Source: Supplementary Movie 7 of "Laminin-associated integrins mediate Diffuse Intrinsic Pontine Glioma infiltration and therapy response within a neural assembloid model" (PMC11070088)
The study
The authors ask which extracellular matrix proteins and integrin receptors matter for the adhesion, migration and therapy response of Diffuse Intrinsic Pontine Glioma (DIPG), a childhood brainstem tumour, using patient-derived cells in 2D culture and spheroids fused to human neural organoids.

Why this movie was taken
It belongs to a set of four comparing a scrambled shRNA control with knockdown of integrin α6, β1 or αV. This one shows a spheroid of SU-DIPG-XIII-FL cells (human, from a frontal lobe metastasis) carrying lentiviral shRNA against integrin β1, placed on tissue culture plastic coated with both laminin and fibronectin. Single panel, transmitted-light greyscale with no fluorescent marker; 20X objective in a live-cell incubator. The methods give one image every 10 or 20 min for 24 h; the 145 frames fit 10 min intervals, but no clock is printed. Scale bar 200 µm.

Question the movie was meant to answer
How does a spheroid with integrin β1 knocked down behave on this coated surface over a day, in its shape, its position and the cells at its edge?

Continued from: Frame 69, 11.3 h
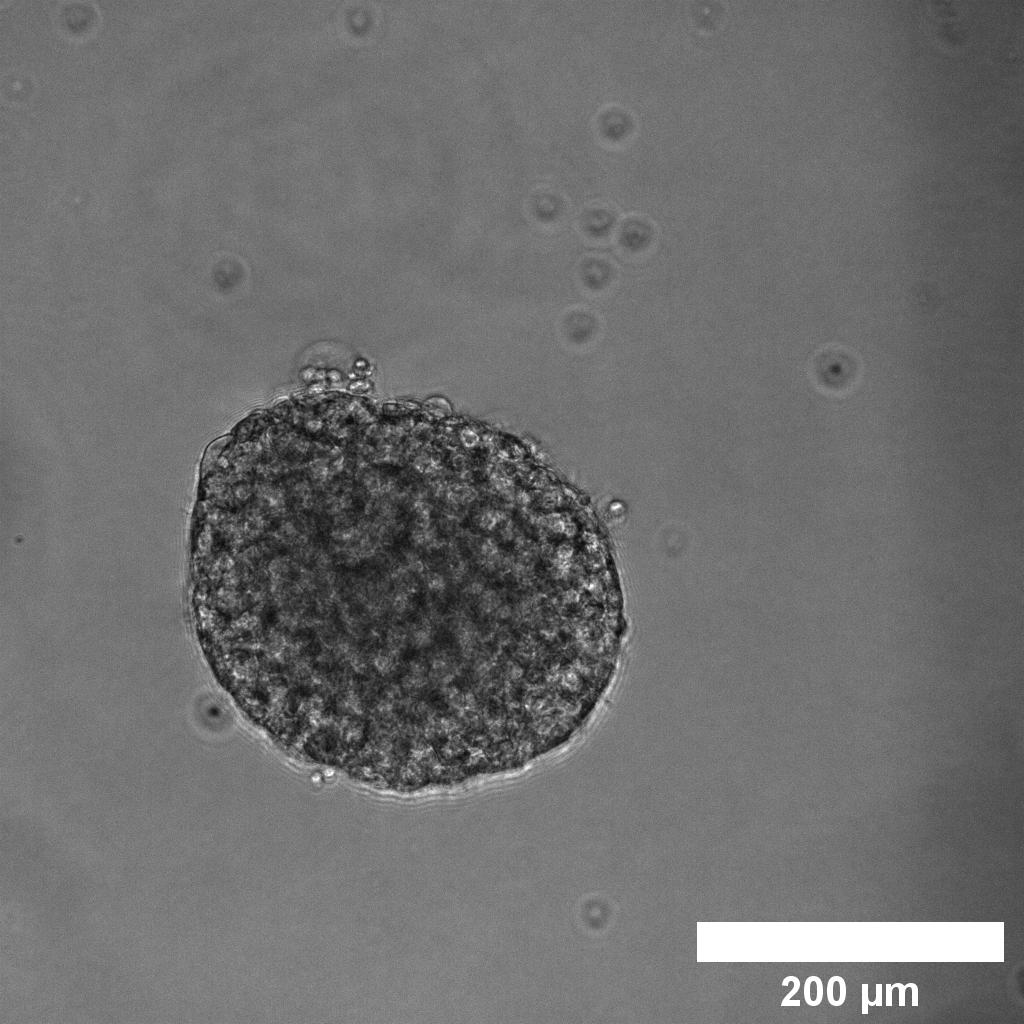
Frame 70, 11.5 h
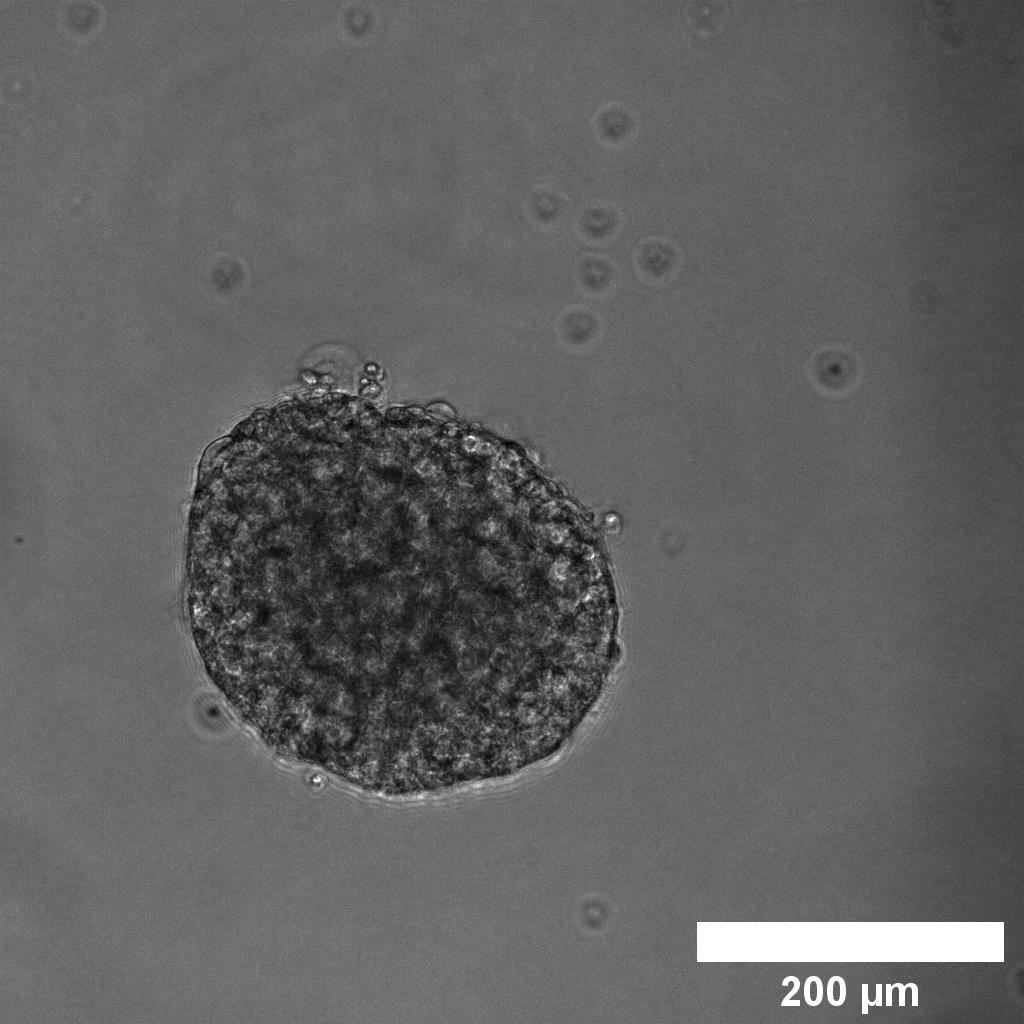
The β1-knockdown spheroid starts turning again without spreading, its centre moving only 3-4 µm in 10 minutes. The turn is about 2° clockwise, against the anticlockwise turning that dominated from 5.3 to 10.3 h. It is shared by the whole rim and the core, so the mass pivots flat as a rigid body. The balloon clump and the rounded rim cell follow it, while the dark body on the trailing rim swings about 5° and the clear blister on the opposite flank barely moves, as loosely held surface bodies might. The footprint is unchanged and no rim cell flattens onto laminin or fibronectin, so the matrix still appears to hold the mass weakly.

Beside the balloon, the small bodies that had just drawn together part by roughly 9 µm, so that gathering was loose and reversible. They are probably tethered blebs or dying cells. The drifting loose body moves another 20 µm past fixed neighbours, again independently of the spheroid.

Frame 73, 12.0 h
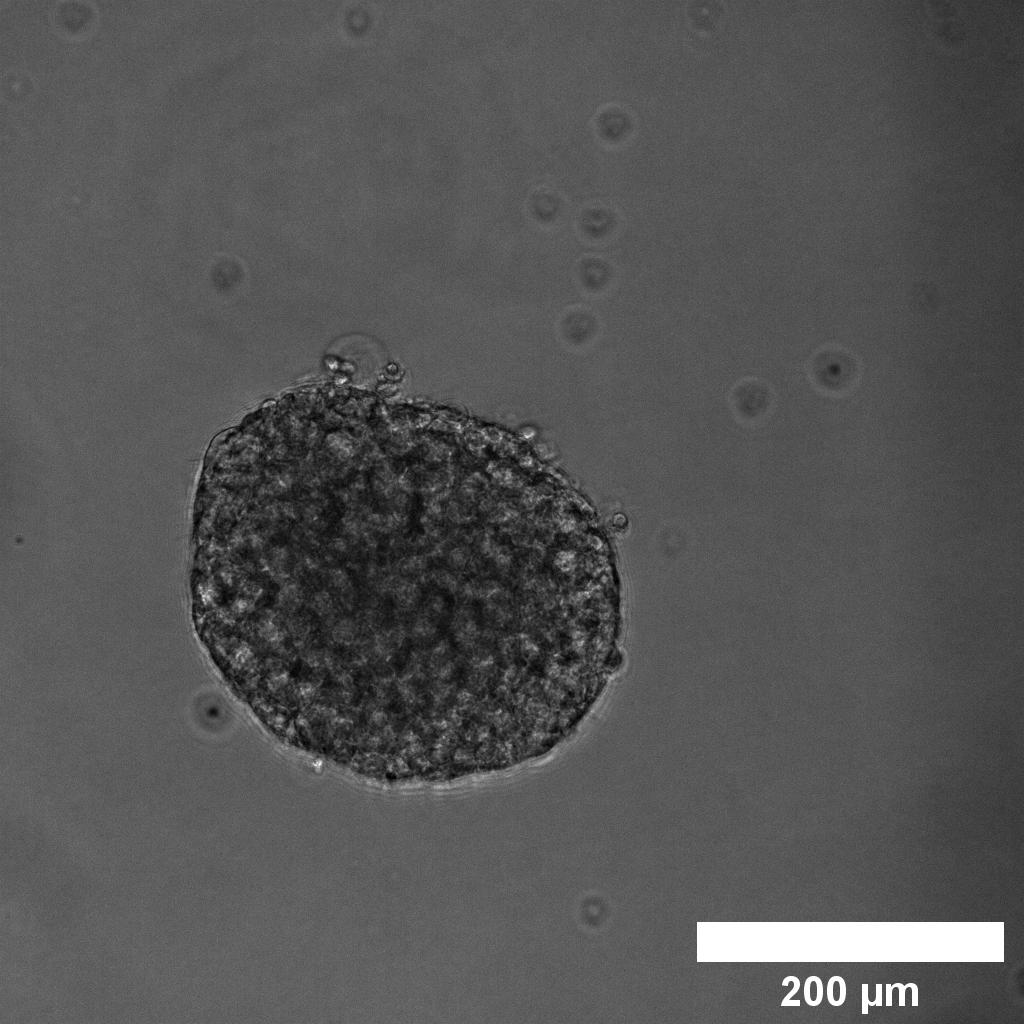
Halfway through the day, the β1-knockdown spheroid still turns and slides without spreading. It turns about 2.7° clockwise in the first 10 minutes, then gives back about 1° in the next 20, and rim and core move together throughout. The balloon clump and the dark body swing somewhat farther than the rim, which again suggests that they are held loosely. The centre hardly moves during the turn, then slides about 7-8 µm over the last 20 minutes, heading partly back the way the mass had come. Since turning and sliding peak separately, the mass probably is not held at many points, though shifting contacts beneath it could do the same.

The footprint stays constant and no rim cell flattens. A clear bleb near the notch fades from profile while a small bright body appears farther along, as expected if surface cells bleb or settle back.

A loose body drifts about 110 µm past fixed neighbours, at a wide angle to the spheroid's slide, so one uniform current carrying both is unlikely.

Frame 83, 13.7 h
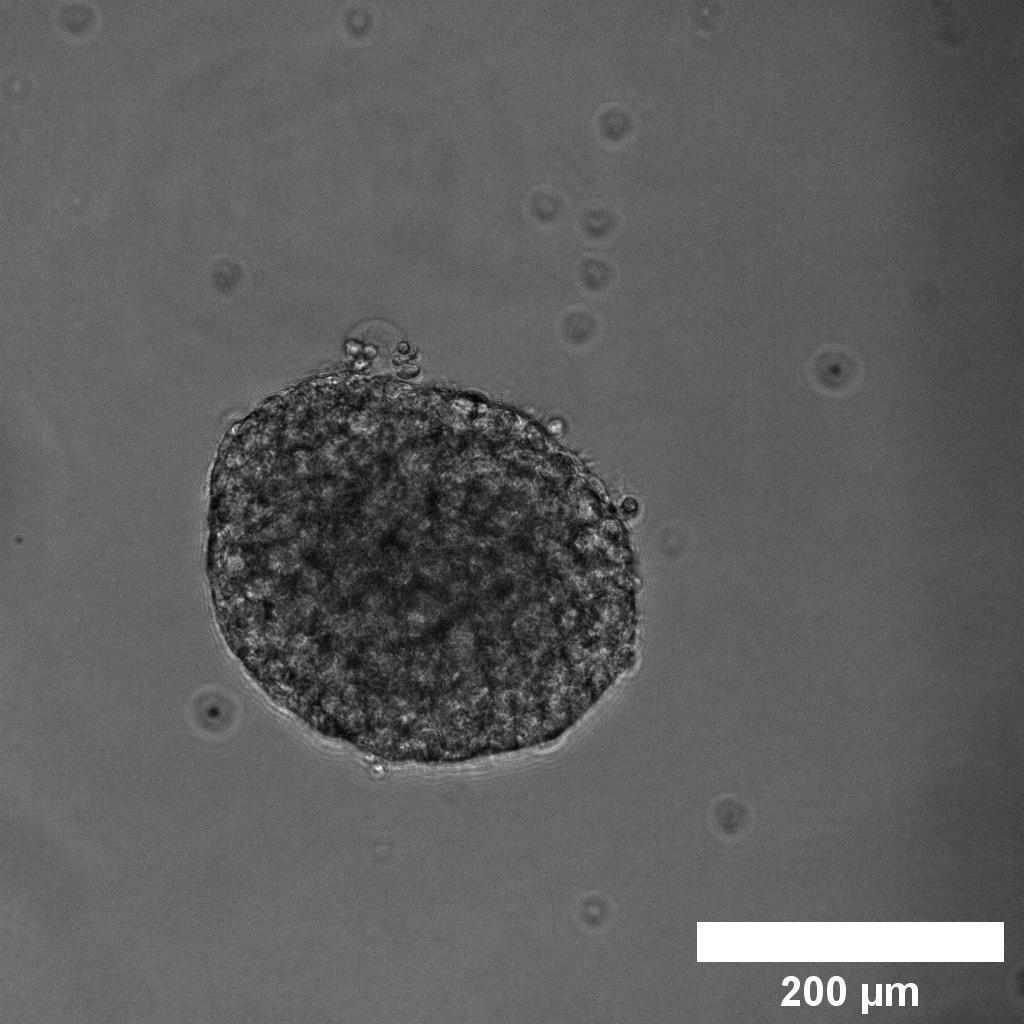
The β1-knockdown spheroid still drifts as one cohesive mass without spreading, its centre moving only about 15 µm in 1.7 h, well below its peak pace. It shifts sideways mainly before 12.8 h, steps back about 3-4 µm near 13.3 h, then moves on in a new direction by 13.7 h. A reversal like this suggests passive nudging or a weak, elastic hold, rather than sustained directional migration. The footprint stays similar and no rim cell flattens onto laminin or fibronectin.

The mass as a whole does not turn, and its core and rim stay in register, yet a small body on the lowest rim slides about 25 µm along it, almost all in the last 20 minutes, while the dark body farther round sinks from profile. These are local movements over a still surface, so the small body is probably only loosely tethered.

The drifting loose body travels about 280 µm, then stops by 13.2 h and stays put. It probably settled, and remains unspread, so stationary bodies nearby need not be integrin-anchored.

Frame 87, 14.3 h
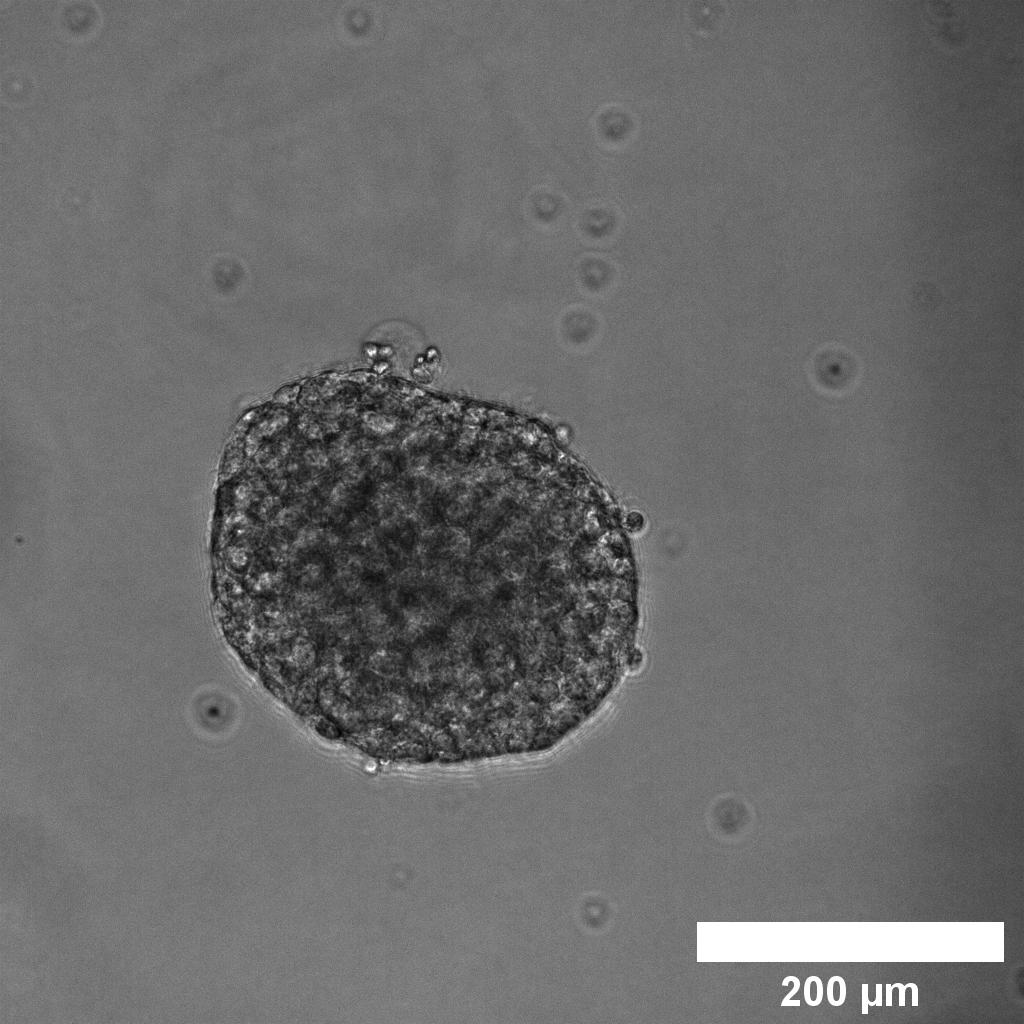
The β1-knockdown spheroid now rocks in place rather than travelling. Its net displacement is only about 2-3 µm in 40 minutes, including an excursion of a few micrometres near 14.0 h that it reverses within 10 minutes, while nearby loose bodies hold still. Its turning reverses too: about 1° anticlockwise in the first 10 minutes, then over 4° clockwise in the next 30. The lowest rim body exaggerates both movements, sliding about 11 µm one way and then back past its starting point, as a loosely tethered body would. The back-and-forth strengthens the case for passive nudging or a weak, compliant hold over persistent crawling, though fluctuating hidden traction could do the same.

The turn is shared by all sides of the rim and by the core, so the mass pivots flat. The dark knob farther round stands out again from 13.8 h. Another dark, rounded cell shows just inside the lower rim by the end, perhaps dying. The rim beyond the balloon flattens, yet the footprint does not grow and no cell spreads onto laminin or fibronectin.

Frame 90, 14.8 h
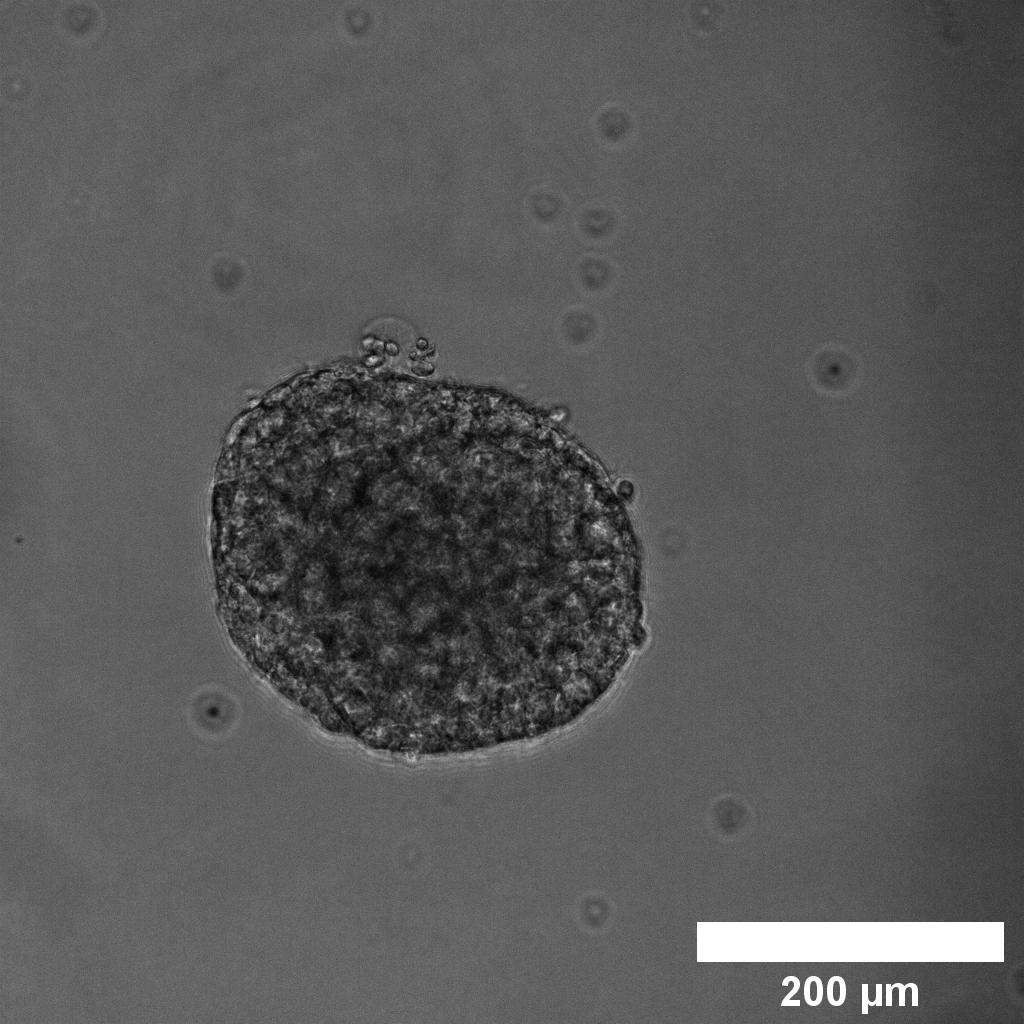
The β1-knockdown spheroid rocks and slides at once. It turns 3.5° anticlockwise in the first 10 minutes, back by nearly 2° in the next 10, then 2° anticlockwise again, for a net turn of about 4°. Meanwhile its centre moves steadily about 6 µm in one direction. All sides of the rim and the core share the turn, so the mass still pivots flat as a rigid body. The lowest rim body and the rounded rim cell swing farther than this, which marks them as loosely held. Jerky turning that keeps changing sense suits a mass held weakly, perhaps near one small contact, though hidden cell traction could do the same.

The dark, rounded cell inside the lower rim stands out at 14.5 h, then fades by 14.8 h, leaving a shallow indentation. It therefore gives no evidence of lasting extrusion of a dying cell. The footprint is constant and no edge cell flattens onto laminin or fibronectin.

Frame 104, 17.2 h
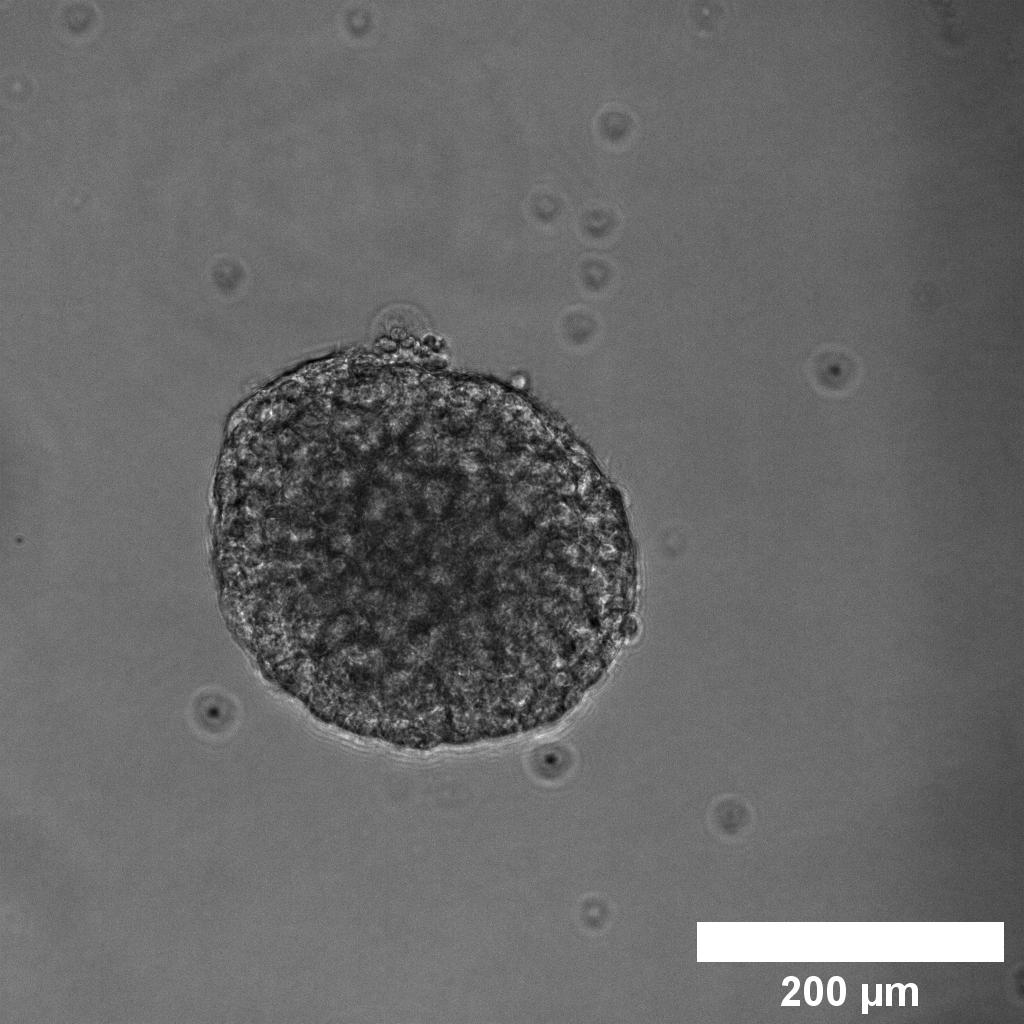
The β1-knockdown spheroid again rocks on the substrate without travelling far or spreading. Its centre shifts about 5 µm sideways by 16.0-16.5 h, with one jolt of about 6 µm that reverses within 10 minutes, then returns, ending only about 6-7 µm from its 14.8 h position. The turning rocks as well, about 3° one way by 15.5 h, 3° back by 15.8 h, then on again, with rim and core moving together and a net turn of only 2°. This repeated return fits a weak, compliant hold, though hidden traction could contribute.

Loosely attached bodies move more than the mass beneath them. The dark knob low on one flank slides about 10-12 µm along the rim by 15.2 h and later reverses, while a small bright body farther along slips over 20 µm, mostly between 15.2 and 15.7 h. The rounded rim cell, which has darkened, flattens into the rim, the lowest rim body fades, and the clump's small bodies gather again late, all without gripping the matrix.

A round, dark-centred body appears beside the lower rim after 16.8 h. It lies outside the earlier footprint, so it more likely drifted in or was shed than was uncovered; it shows no spreading or migration. After 17 h the footprint remains similar and no edge cell flattens onto laminin or fibronectin.

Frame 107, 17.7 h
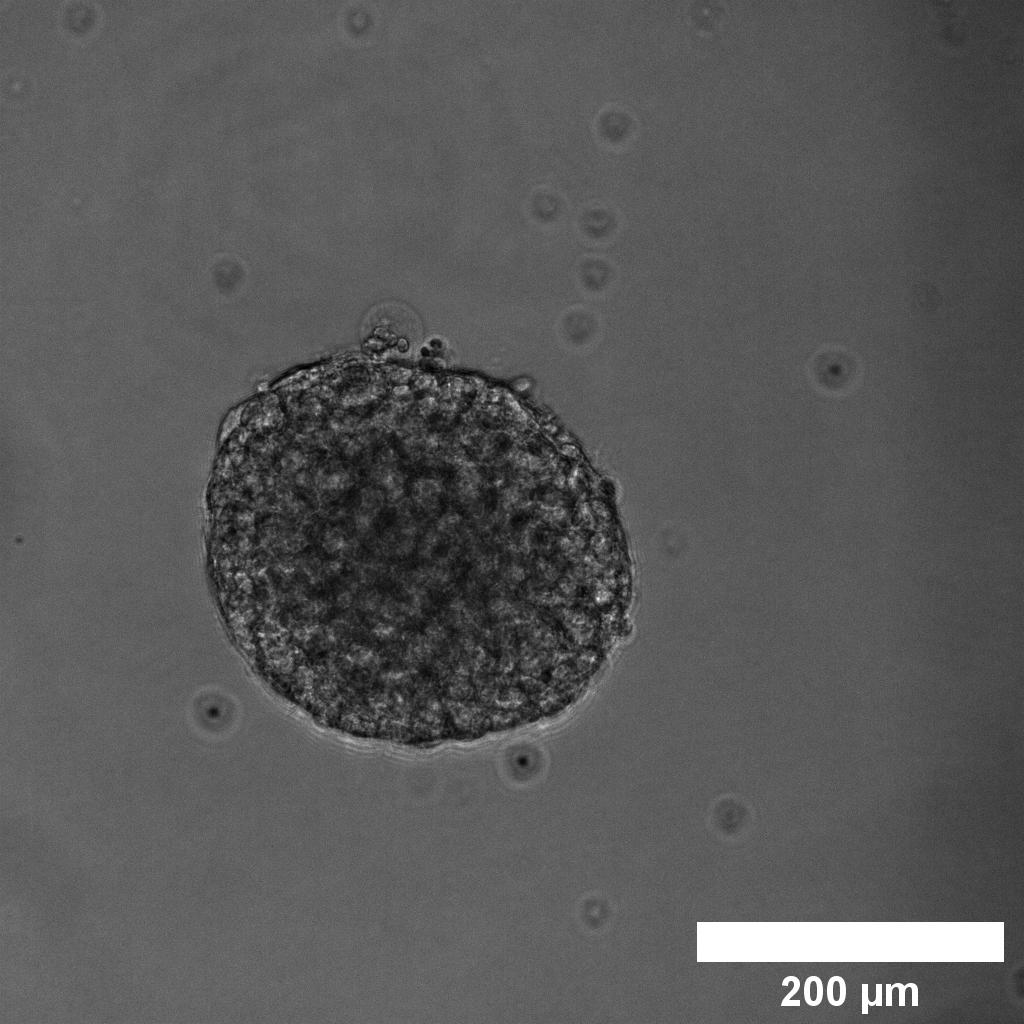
The β1-knockdown spheroid shifts only about 4 µm in half an hour, and turns about 2° anticlockwise as a rigid body, still cohesive and unspread, but its surface reorganises. The clear small bodies now lie within the balloon's thin outline. In the first 10 minutes they pull away from the neighbouring cluster with dark centres, opening a gap of several micrometres as the balloon side swings away and the dark ones hardly move. Like the earlier gathering and parting, this points to loosely tethered bodies. Fragments enclosed in a swollen membrane would fit a dying cell, and the dark, compact ones could be dying-cell fragments too.

A clear blister and a tiny body come into profile on the upper flank by 17.3 h, and the darkened rim cell stands out again by 17.5 h while the knob on the lower flank sinks toward the rim. Renewed blebbing or cell rounding could explain this.

The newcomer beside the lower rim slides about 19 µm, mostly in the first 10 minutes, which shows it is unanchored and supports drift or shedding rather than uncovering. No rim cell flattens onto laminin or fibronectin.

